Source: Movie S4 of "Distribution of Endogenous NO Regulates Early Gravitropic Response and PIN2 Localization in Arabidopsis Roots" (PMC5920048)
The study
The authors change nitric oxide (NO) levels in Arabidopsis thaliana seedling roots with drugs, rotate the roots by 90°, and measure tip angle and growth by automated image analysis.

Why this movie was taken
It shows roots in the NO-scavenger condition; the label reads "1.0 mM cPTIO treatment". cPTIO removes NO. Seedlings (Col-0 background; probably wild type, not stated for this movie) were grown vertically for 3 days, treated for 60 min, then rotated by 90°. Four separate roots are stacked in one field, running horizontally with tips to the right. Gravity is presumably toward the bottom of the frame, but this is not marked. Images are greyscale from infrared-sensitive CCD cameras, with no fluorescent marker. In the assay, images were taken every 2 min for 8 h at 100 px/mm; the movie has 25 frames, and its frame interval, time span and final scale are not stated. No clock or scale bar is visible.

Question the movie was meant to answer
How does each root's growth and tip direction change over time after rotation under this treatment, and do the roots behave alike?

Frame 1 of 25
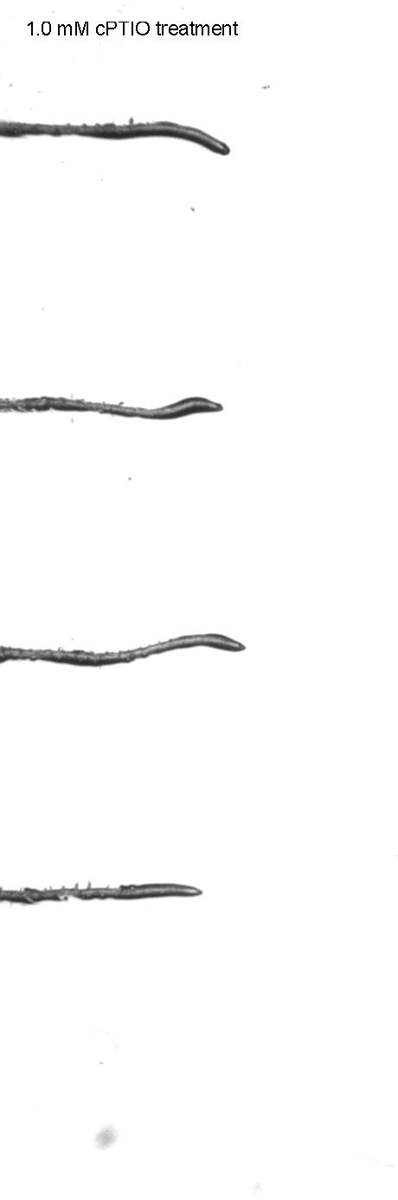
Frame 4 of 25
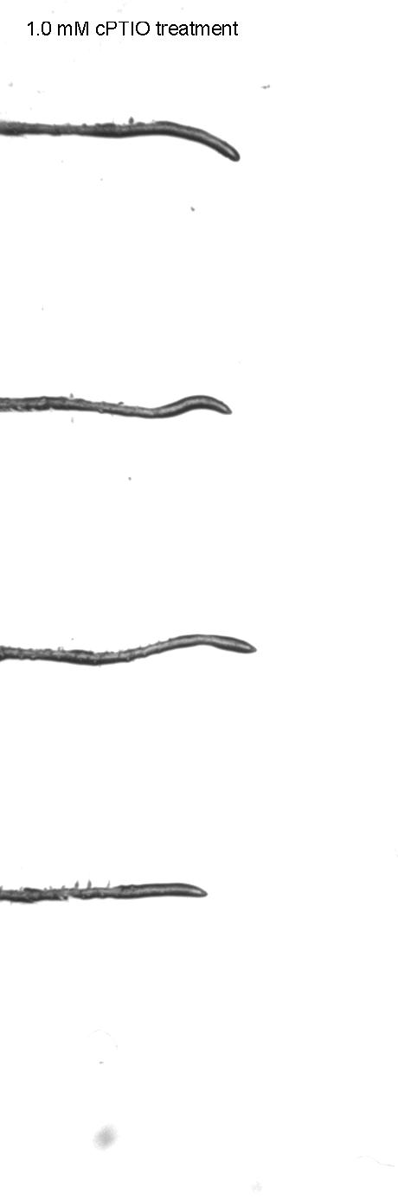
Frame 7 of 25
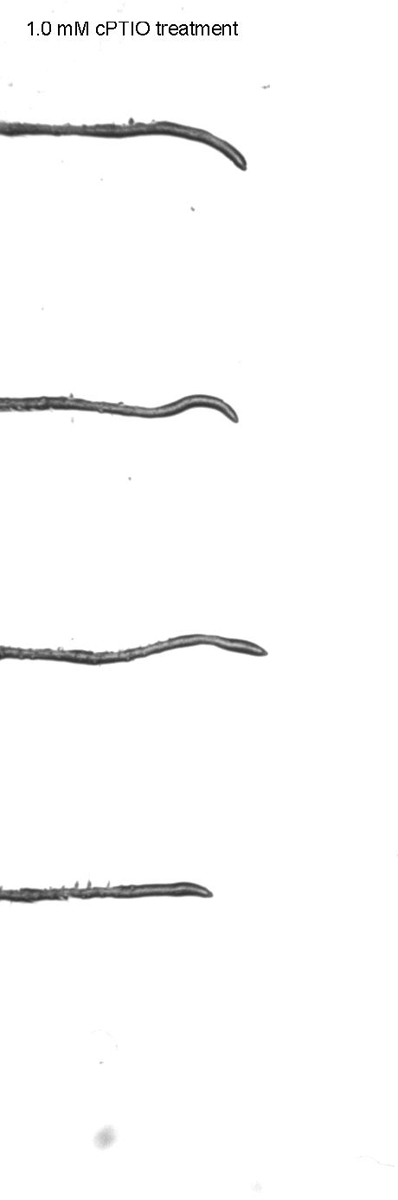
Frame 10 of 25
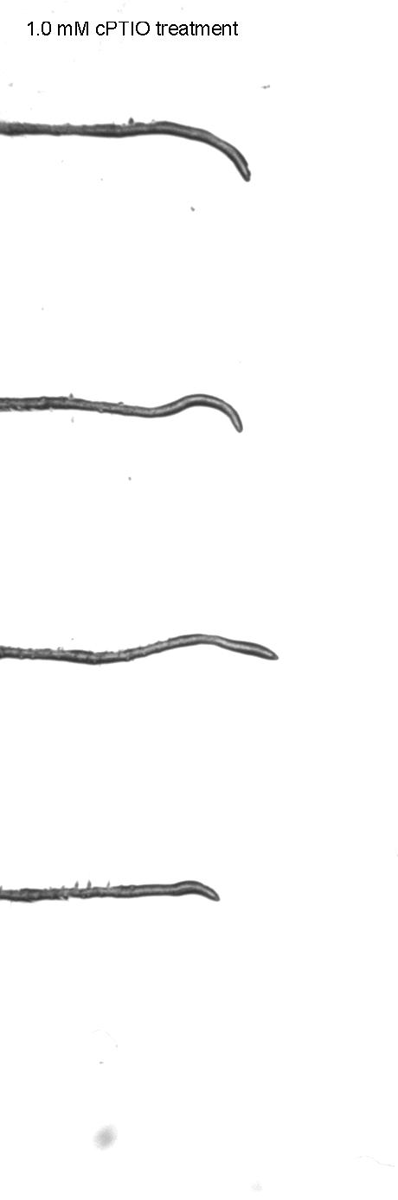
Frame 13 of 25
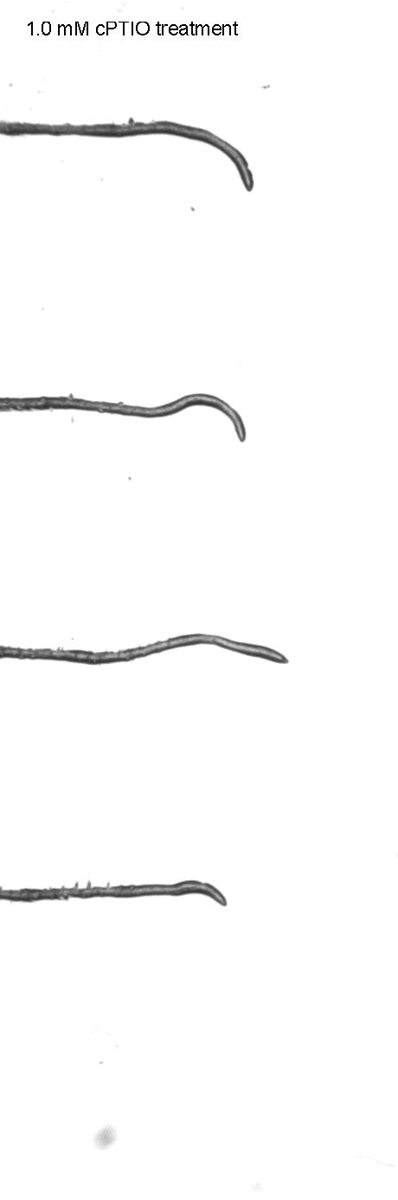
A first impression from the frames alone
Root hairs seem frozen: no new hairs appear on newly grown tissue and existing hairs do not lengthen. Seen: the most distal hair or bump on the uppermost root and the short hairs on the lowest root keep the same place and about the same length from frame 1 to 25. On the uppermost root, the smooth stretch between its last bump and the tip roughly doubles along the curve, and no new hairs can be resolved on it. Established: in a steadily growing root, hairs start at a roughly constant distance behind the tip and keep pace with it. A growing hair would extend by a visible fraction of a root diameter or more over several hours, and NO has been reported to promote root hair formation. Inference: under cPTIO, hair initiation and hair tip growth may both stop while axial elongation continues. That would give an internal NO-sensitive readout independent of bending, and evidence that the scavenger is acting even in roots that bend well. Caveats: the time span is not stated, the imaging may miss thin hairs, and hairs pressed against the medium or pointing at the camera would be hidden. The notes used hairs only as a marker of age.

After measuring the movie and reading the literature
No new root hairs seen behind scavenger-treated tips
Four roots bathed in a chemical that removes nitric oxide kept growing for about eight hours but showed no clear new root hairs on the fresh part, while two of four untreated roots clearly made small ones; because untreated roots also had few hairs and each condition is only one or two movies, the drug is a possible but unproven cause.

The tests that would settle this cannot be run here: same-plate controls, washout, an NO donor rescue and a dose response. What follows is therefore an observation with an untested cause.

The first reader saw root hairs that seemed frozen while roots under 1.0 mM cPTIO kept growing. For new hairs this holds. The movie's first and last frames match the paper's 0 h and 8 h stills, and growth of 58-80 px agrees with Fig 1B at 100 px/mm, so it covers about 8 h. I straightened each root and counted outline bumps on tissue that passed through the hair-forming distance during the run. With a 65 px window edge, 4 of 4 main roots show none at any setting; with a 75 px edge one root shows a single bump on the boundary. Older tissue just behind carried 3-5 bumps. On the top root the bare stretch doubled, 78 to 158 px.

The claim that existing hairs do not lengthen is only mostly right. One hair on the lowest root rose from 2.6 to 5.8 px in five frames, then seemed to shrink. Hairs darken or fade in place as the outline thins, so hair length is not a firm measure.

The reader's own refutation was that controls might also lack hair growth. They nearly do, but not wholly. Two of four control roots gain bumps at all 36 settings, and one shows clear hairs from about frame 13; a third is positive only at looser settings. In the second 1.0 mM movie two of three growing roots are bare at every setting and the third has faint bumps only at the loosest. Counting robust roots, 2/4 against 0/7 gives p=0.11; counting faint bumps gives 0.024 or 0.088. Roots share plates, so even these are optimistic. The 0.2 mM roots are bald throughout and say nothing.

Control hairs are also few, late and at most 50 um long, against a published 1.3-1.5 um/min. Transfer to new agar with liquid poured on the root may suppress or hide hairs in all conditions. A drug effect (about 40%) and the assay plus plate differences (about 38%) are close to even; poor visibility takes most of the rest. NO loss and toxicity cannot be separated.

The paper does not score hairs; it cites NO's role in hair growth, and Fig 2A shows the bare tissue without comment. Reduced hair growth under cPTIO is published in rapeseed (PMC7729517). Only the time course in growing Arabidopsis roots would be new.

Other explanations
1. Assay effect plus plate or batch difference, about 38%. Transfer to fresh agar and liquid poured on the root suppresses or flattens hairs in every condition. For: control growth of hairs is far below the published rate; control and 0.2 mM roots nearly bald at the start; movies differ in hairiness in frame 1. Against: 2 control roots robustly gain bumps, 0 of 7 treated do.

2. Hairs present but not visible (clipped white, about 10 um pixels, hairs into agar or toward camera, draining film), about 15%. For: hairs darken, pale and shrink in place. Against: thin pale hairs are resolved in control root 4 and on old treated tissue in the same format.

3. General toxicity or by-products at 1.0 mM as the whole cause, about 5% beyond what is inside the drug account. For: growth falls at 1.0 mM (Fig 1B); one Video2 root did not grow. Against: 7 of 8 treated roots grow and 4 bend down.

4. Slower growth alone, under 5%: tissue was scored by distance from the tip, and slower roots have older tissue there.

5. Movie fault, rejected: frame differences decline smoothly and debris stays fixed.

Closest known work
Nearest opened: PMC7729517 (passages). 100 uM cPTIO alone for 3 days lowers NO and significantly reduces root hair growth in rapeseed. Same: this scavenger against hair growth. Different: species in the drug test, lower dose, end point. Left as new: only the time course in Arabidopsis, in roots that go on growing.
PMC9551039 (passages): NO donor restores hairs in rhd6; opposite direction.
PMC3792037 (passages): live wild-type hair growth rates, used as yardstick; no NO.
PMC3756283 (passages): cPTIO signal falls within 130 min in cultured cells, more slowly with seedlings; a caution for an 8 h effect.
PMC9409447 (abstract only): salicylic acid inhibits both gravitropism and root hair development.
Lombardo et al. 2006 and Lombardo and Lamattina 2012: not found in PMC searches, not opened; known only from citations in PMC5920048 and PMC7729517.

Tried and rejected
First outline measure (fixed window, 1.5 px) was too coarse; replaced by two-sided peak counts over 5-frame medians, then tested at 36 settings with a near-tip noise control, which reduced robust control positives from 3 to 2 of 4. Earlier wording 'arrest within 1-2 h' dropped: one treated hair seemed to extend over 2 h after drug. Dose response not testable. Hair length over time not reliable because visibility drifts. First crop sheet missed most of the roots and was redone.

